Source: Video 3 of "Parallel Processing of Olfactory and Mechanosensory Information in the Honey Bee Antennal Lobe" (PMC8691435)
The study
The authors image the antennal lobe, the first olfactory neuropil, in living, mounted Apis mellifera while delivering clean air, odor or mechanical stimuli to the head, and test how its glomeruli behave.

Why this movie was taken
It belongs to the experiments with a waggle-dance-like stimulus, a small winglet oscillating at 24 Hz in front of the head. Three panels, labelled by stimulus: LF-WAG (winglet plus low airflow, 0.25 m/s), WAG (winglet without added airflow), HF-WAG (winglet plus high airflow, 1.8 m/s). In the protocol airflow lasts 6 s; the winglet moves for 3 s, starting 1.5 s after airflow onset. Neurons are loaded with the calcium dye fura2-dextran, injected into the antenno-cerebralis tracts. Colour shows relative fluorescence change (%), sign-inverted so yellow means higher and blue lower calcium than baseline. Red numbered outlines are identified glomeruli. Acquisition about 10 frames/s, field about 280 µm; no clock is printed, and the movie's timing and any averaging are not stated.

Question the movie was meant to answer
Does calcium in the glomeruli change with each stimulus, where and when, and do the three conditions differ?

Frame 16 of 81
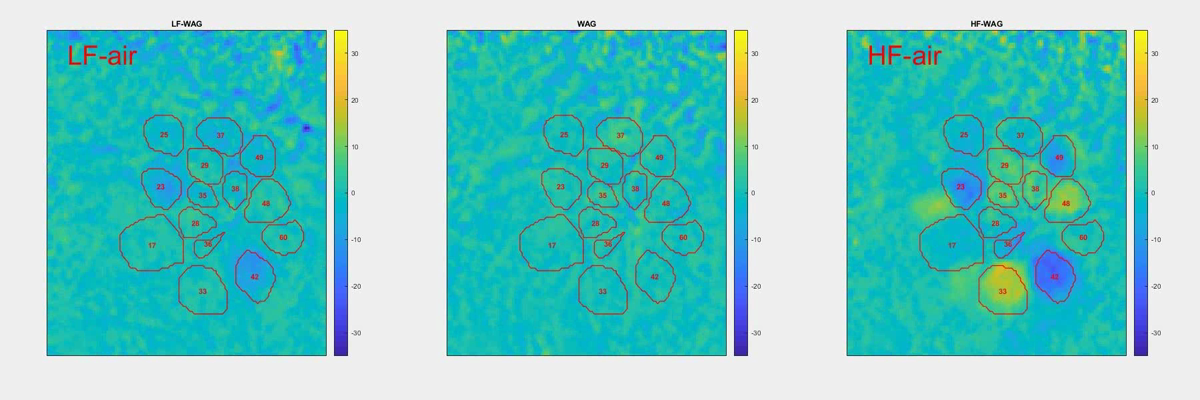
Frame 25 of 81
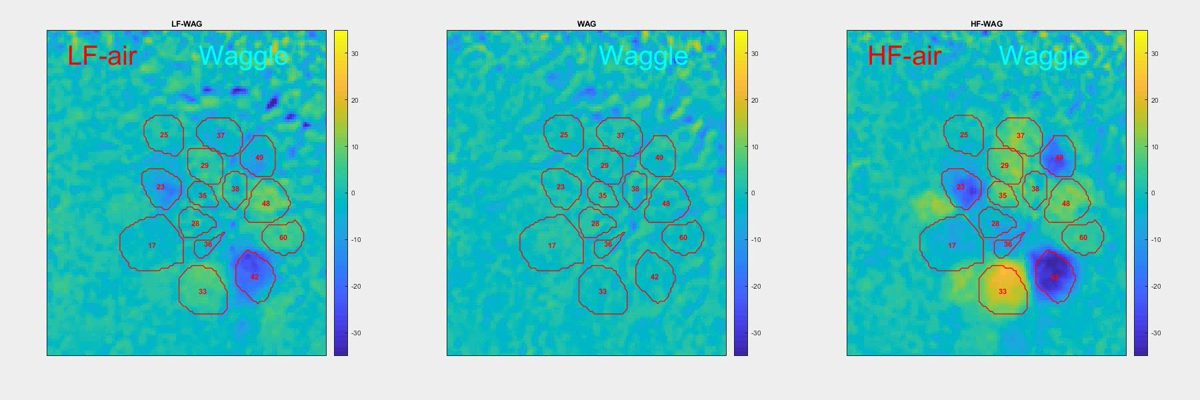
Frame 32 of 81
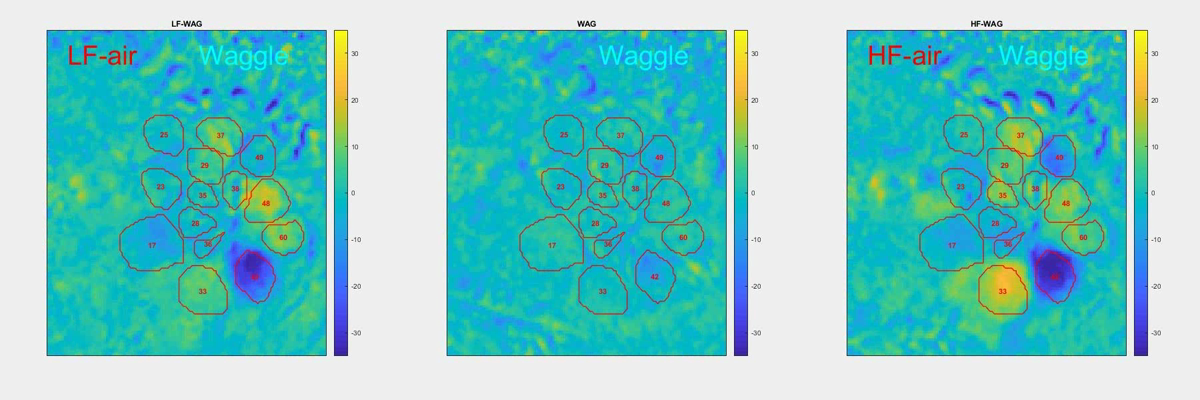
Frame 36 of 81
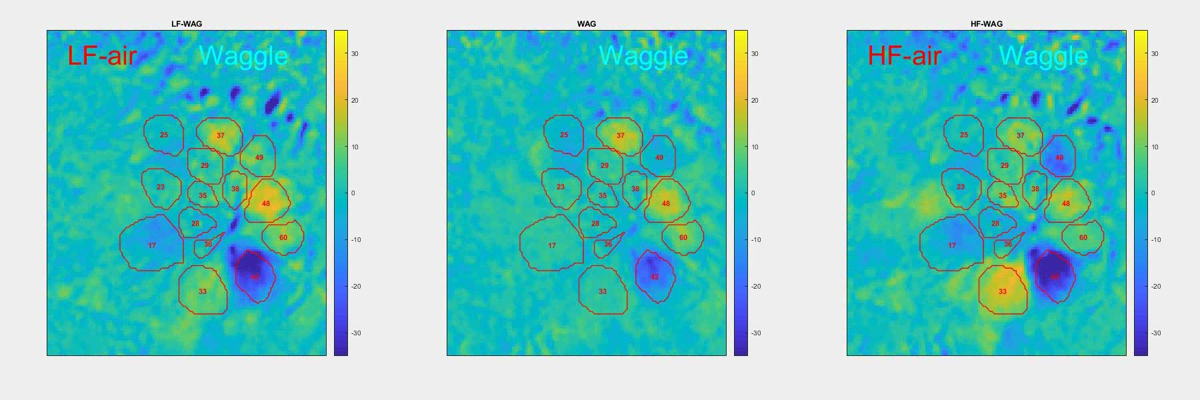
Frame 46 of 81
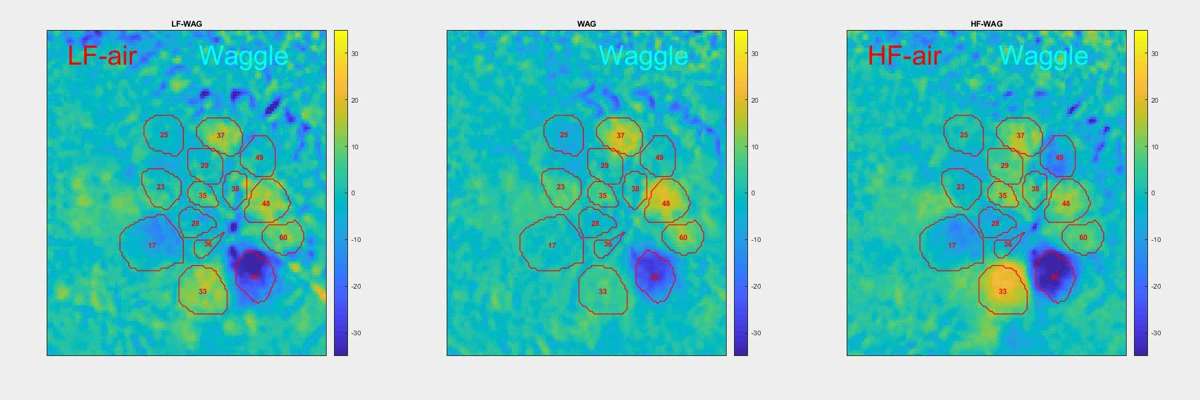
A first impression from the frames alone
Two response groups: the winglet is not equivalent to stronger air. Seen: 48 and 37 rise and 42 falls with strong air and with the winglet alone, and 60 also rises with the winglet. In 23, 29 and 49 the winglet acts differently from strong air: under weak air it lifts 23 and 49 and weakens 29, while strong air lowers 23 and 49 and raises 29. Glomerulus 33 is high in strong air and only slightly raised by the winglet alone. Inference: one group may report any disturbance near the antenna and another steady flow, so relative glomerular activity could separate oscillating from steady air. Scent, humidity or temperature carried differently by each stimulus could also produce two patterns.

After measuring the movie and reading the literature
Winglet differs from steady air; two groups fail
In the one bee shown, a waving winglet gives a different pattern in the first smell centre from steady air, as the source paper already plots, but the proposed two fixed response groups are not there and one key glomerulus behaves oppositely in other bees.

Is a waving winglet, to the bee antennal lobe, just another strength of wind? The first reader thought not, and proposed that 37, 48, 60 and 42 report any disturbance while 23, 29, 49 and 33 separate winglet from steady flow.

What could not be tested comes first. True functional groups need several bees, flows and oscillation amplitudes; the mechanism needs air speed at the antenna. None is available. The movies seem to show one bee, and winglet alone appears once.

The description holds for 6 of the reader's 8 glomeruli. Winglet alone raises 37, 48 and 60 by 14, 15 and 8 % and lowers 42 by 25 %, the same signs as strong air. Glomerulus 23 reverses (air about -10, winglet +6) and 33 responds far more to air (+18 against +5). Over 14 glomeruli, 7 share sign and only 23 firmly reverses. A mix of the two tested flows leaves 37 % of the winglet pattern unexplained, against 2-21 % for repeated early flow periods (42 was left out of that control, and without it the winglet figure is 55 %). Late in trials flow itself fits less well, up to 35 %, and very weak flow was never tested.

The grouping fails. Weak air inhibits 23 and 49 as much as strong air; the winglet alone does not lift 49; the weakening of 29 lies within repeat spread. Clustering splits glomeruli by sign of the air response instead. Across bees, strong air raises 49 (+2.67) and the winglet raises 29; strong inhibition of 49 belongs to 1 of 7 bees (by eye). Glomeruli 23 and 33 do hold in bee means.

A replacement reading was also tried: in weak air the winglet pattern might override the air pattern. This bee agrees in 7 of 9 glomeruli (p=0.18) and bee means in 9 of 11, but the 24 Hz repeat in Video 4 agrees in only 4 of 9. It is a tendency. The apparatus photograph shows the winglet directly in front of the air outlet, so simple disruption of the stream could produce it. Nothing is specific to 24 Hz, since 4 Hz acts similarly.

Scent or humidity are unlikely, since silicone coating abolished the plotted air and winglet responses but not the odour response, though only one coated winglet trace is shown.

The source already says winglet responses differ, tests each glomerulus and plots this bee's traces. It makes no vector comparison and names no groups. The finding is real in part, mostly already in the source, and its grouping is not supported.

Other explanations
1. Winglet equals some constant flow. Against: fits fail within LF-HF. For: late-trial flow also fits less well (up to 35 % unexplained), and the winglet's mean 0-0.03 m/s lies below both tested speeds. 0.15.
2. Winglet physically breaks up the weak stream, so the lift of 23 and 49 is air removed. For: Fig S1 shows the plate standing directly in front of the tube outlet; 49 falls back to -7.5 after the winglet stops while air continues. Half-responses come earlier with LF than with winglet alone in 5 of 5 measurable glomeruli (3-6 frames) in this movie and 4 of 4 in the 24 Hz repeat. Against: 33 and 42 do not fall back; at 4 Hz glomerulus 23 shows no lead. 0.45 as main contributor to combined-stimulus effects; cannot explain winglet alone.
3. Antennal-lobe inhibition mixes two mechanosensory inputs. Untested. 0.35.
4. Odour, humidity, temperature. Against: no stream in winglet alone; air filtered and humidified; coating abolished the three plotted air/winglet responses (38, 42, 25) while the odour response persisted, delayed. Coating could also block hygro/thermo input, and coated winglet data are plotted for one glomerulus only. 0.1.
5. Imaging artefact. Motion flashes (frames 12, 72) lie outside measured windows. Below 0.05 for 37, 42, 48, 60, 33; about 0.1 for 23 (drift); about 0.5 for 29; 36 unusable.
6. Oscillation-specific (24 Hz) code. Not shown: 4 Hz lifts 23, 37, 48, 49 too.

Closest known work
NEAREST OPENED: PMC8691435 (the source): same data, per-glomerulus winglet and airflow responses with statistics. Left as new: only the vector comparison, the failed grouping test, and the weak replacement tendency.
PMC9667105 (opened, passages): review/model of moth and bee antennal-lobe mechanosensory responses; discusses the source and wind speed, and proposes a functional division of labour in the lobe; no oscillating-versus-steady comparison in the passages read.
PMC13596557 (opened, passages; 2026 preprint): model of bee projection-neuron response types to air puffs varying with wind speed; not steady versus oscillating air.
PMC10342208 (opened, keyword search): dance review; no hit for winglet or source authors.
Not opened, title and opening only: PMC4023023 and PMC6960095 (fly Johnston's organ: vibration- and deflection-sensitive groups, the idea's nearest established form, in another organ and animal); PMC8529024 (moth lobe model).

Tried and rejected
- Two groups as proposed: not recovered by clustering.
- Winglet as intermediate flow: rejected between LF and HF, but the control is weaker late in trials (up to 35 % unexplained).
- Addition of winglet and weak air: 66 % unexplained here, 42 % in bee means.
- Replacement as a firm result: 7 of 9 (p=0.18), 4 of 9 in the repeat, equal weights 0.52/0.52.
- Strong-air-specific inhibition of 23 and 49: weak air does the same.
- Winglet weakening of 29 in weak air: within repeat spread.
- 24 Hz specificity: 4 Hz acts similarly.
- 36: decoded sign disagrees with Fig S6; dropped from counts.
Limits: one bee; display-decoded values; LF and HF comparisons come from separate movies; per-bee values by eye from Fig S3; p values treat glomeruli as independent.

